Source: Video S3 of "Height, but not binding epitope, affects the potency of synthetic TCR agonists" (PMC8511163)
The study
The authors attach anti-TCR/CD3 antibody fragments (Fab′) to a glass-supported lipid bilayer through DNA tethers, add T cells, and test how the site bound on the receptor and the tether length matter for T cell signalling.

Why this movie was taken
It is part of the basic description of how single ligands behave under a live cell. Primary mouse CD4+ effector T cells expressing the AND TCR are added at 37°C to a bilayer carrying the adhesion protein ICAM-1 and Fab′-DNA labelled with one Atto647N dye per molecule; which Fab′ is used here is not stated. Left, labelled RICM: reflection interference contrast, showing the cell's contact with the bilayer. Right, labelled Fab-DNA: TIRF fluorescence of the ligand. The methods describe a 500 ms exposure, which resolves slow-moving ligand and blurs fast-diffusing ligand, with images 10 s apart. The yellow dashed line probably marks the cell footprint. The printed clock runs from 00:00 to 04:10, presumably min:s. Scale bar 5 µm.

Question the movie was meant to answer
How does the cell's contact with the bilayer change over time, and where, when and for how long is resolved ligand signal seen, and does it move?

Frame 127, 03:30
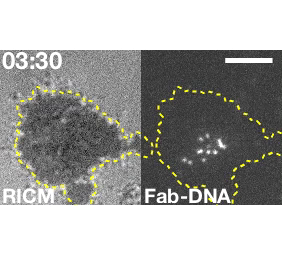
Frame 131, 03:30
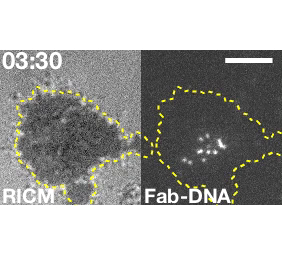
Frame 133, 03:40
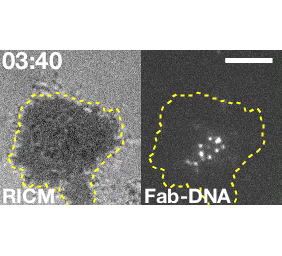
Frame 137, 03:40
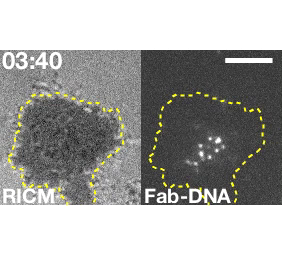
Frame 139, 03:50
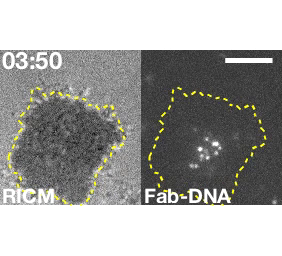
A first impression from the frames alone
Gathered ligand spots look brighter than early or newly captured ones while the number of resolved spots falls. Seen: early spots (00:30 to 01:10) are small and similar in brightness. From about 03:20 several spots in the gathered group look brighter and larger, and at 04:00 the spots newly seen near the margin look dimmer than the brightest central ones in the same image. Resolved spots fall from about fifteen at 02:00 to roughly nine to twelve. Known: with one dye per ligand, bleaching can only remove light. Inference: some late spots may hold two or more receptor-bound ligands within the diffraction limit, so the notes' reading of singly transported ligands may apply mainly before about 03:00. Other explanations are less motion blur for better-held ligand, membrane pulled closer to the bilayer, uneven TIRF illumination, a focus change, or display saturation.

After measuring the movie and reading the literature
Bright late spots are several ligands overlapping
As one T cell drags single bound ligands towards its centre, some spots become two to four times brighter and fewer separate spots can be counted, because neighbouring ligands come too close together for the microscope to separate; whether they are also physically held together is not known.

What cannot be tested comes first. Only this movie shows a cell, so everything rests on one cell (0 of 2 other movies usable), and bleaching steps cannot be counted at 10 s spacing. One test came out against the simplest version of my reading and is given below.

Each spot starts as about one bound ligand: 1 of 99 spots from 20 to 110 s exceeds 3000 units, where a single is about 1720. The share then rises to 12 of 102 by 190 s and 17 of 64 by 250 s, while resolved spots fall from 15 to 9-11. The first reader's observation is real.

The cause best supported is optical overlap. With the width of a point source fixed, 28 of 30 bright spots need two or more emitters, against 5 of 85 isolated control spots. Summed light stays within 22.9-28.3 thousand units from 120 to 230 s, although balanced loss and new binding could also hide in that range. Two singles close in at 70 and 80 s and appear as one double-brightness spot at 90 s; the bright spots of 170 s are followed at 180 s by single-level spots with nearly the same total. The newly captured and lagging pairs carry about one ligand each, so they only look dim beside overlapped spots.

Focus, blur or membrane height could add a little: narrow spots rise about 9%. They do not explain multi-emitter shapes. Two of the 30 bright spots do not clearly need a second emitter.

Random crowding alone is less secure. It makes overlapped peaks readily, but four emitters staying within reach for four images occurs in only 0.3-4% of simulations, and one spot does this from 220 to 250 s. The simulation ignores inward flow and was run after the spot was chosen. A held-together group is therefore possible, in one spot of one cell, and is untested.

The authors already report the main point. Their supplement says binding events may overlap and become difficult to track as they convene in the kinapse; the text limits tracking to about 2 min; Fig. 3A stops at 02:00; and they discuss several ligands in a diffraction-limited area, with Fig. S7C. A later paper with the same kind of assay accepts only tracks without splits or merges (PMC9718779). What remains new is a ligand estimate per late spot in one cell. The reader's inference is supported, but overlap begins by 90 s, not only after 03:00, and is not in itself evidence of a stable cluster.

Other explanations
Measurements against simple random crowding: four or more emitters within 3 px in four consecutive images happen by chance in only 0.3-4% of simulations (7-20% in one image), yet the brightest spot lasts 220-250 s. This null is a uniform disc, ignores converging flow, and was run after choosing the spot. At 240 and 250 s the best fit still leaves one component of 3579-3880 units, about two ligands in one spot, although pixels there are clipped. Ligands physically held together, in addition to overlap: about 25-30%. Less blur, membrane height, focus or TIRF-field change: about 4% as main cause. They predict brighter singles and more light; singles rise about 9% between the first and last period (linear p = 0.018; Spearman p = 0.10), so a small contribution is not excluded, but they do not explain multi-emitter shape or separation at 170-180 s. Two of 30 bright spots did not clearly need a second emitter (200 s, BIC gain 9; 230 s, gain 0); these could be exactly coincident ligands or truly brighter ones. Rescaling or saturation: under 1%. Multiply labelled ligand: under 2% (over 99% single-step bleaching reported).

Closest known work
PMC8511163 (source; opened): states overlap and convergence; lacks the brightness count. PMC9718779 (opened, selected passages): same kind of assay with pMHC; single complexes move to the cell centre, tracks are accepted only without splits or merges, and rare pMHC dimers are told apart; so merging is a known complication. PMC3701909 (opened, selected passages): single pMHC:TCR move to the centre; ZAP70 features are brighter near the centre later, a different label. PMC6591008 (abstract only, not opened): B cell receptor microclusters coalesce. What is left as new: only a per-spot ligand estimate in one cell, plus one long-lived bright spot of unsettled meaning.

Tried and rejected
First fit counted label text as spots; redone with the text masked. My first report's claim that the parents of the brightest spot sum exactly (7883 to 7740) is withdrawn: a third neighbour (2248) was left out, and the region sums are 6069, 7883, 8445, 9988, 8034 at 190-230 s, so parentage is not closed. My claim that the 90 s pair separates again at 100 s is weakened: one partner would have to move about 11 px, against a median relative step of 3.6 px. Fitted local background in the crowd rises from about 70 to 73-78, unexplained. Total light is highest in the last two images (30.6 and 31.9 thousand); the new pair supplies about 3 thousand of each. The light-conservation test cannot exclude losses balanced by new binding. The four-in-one rate in a check (nearest-peak assignment) is higher than in the stricter a check.

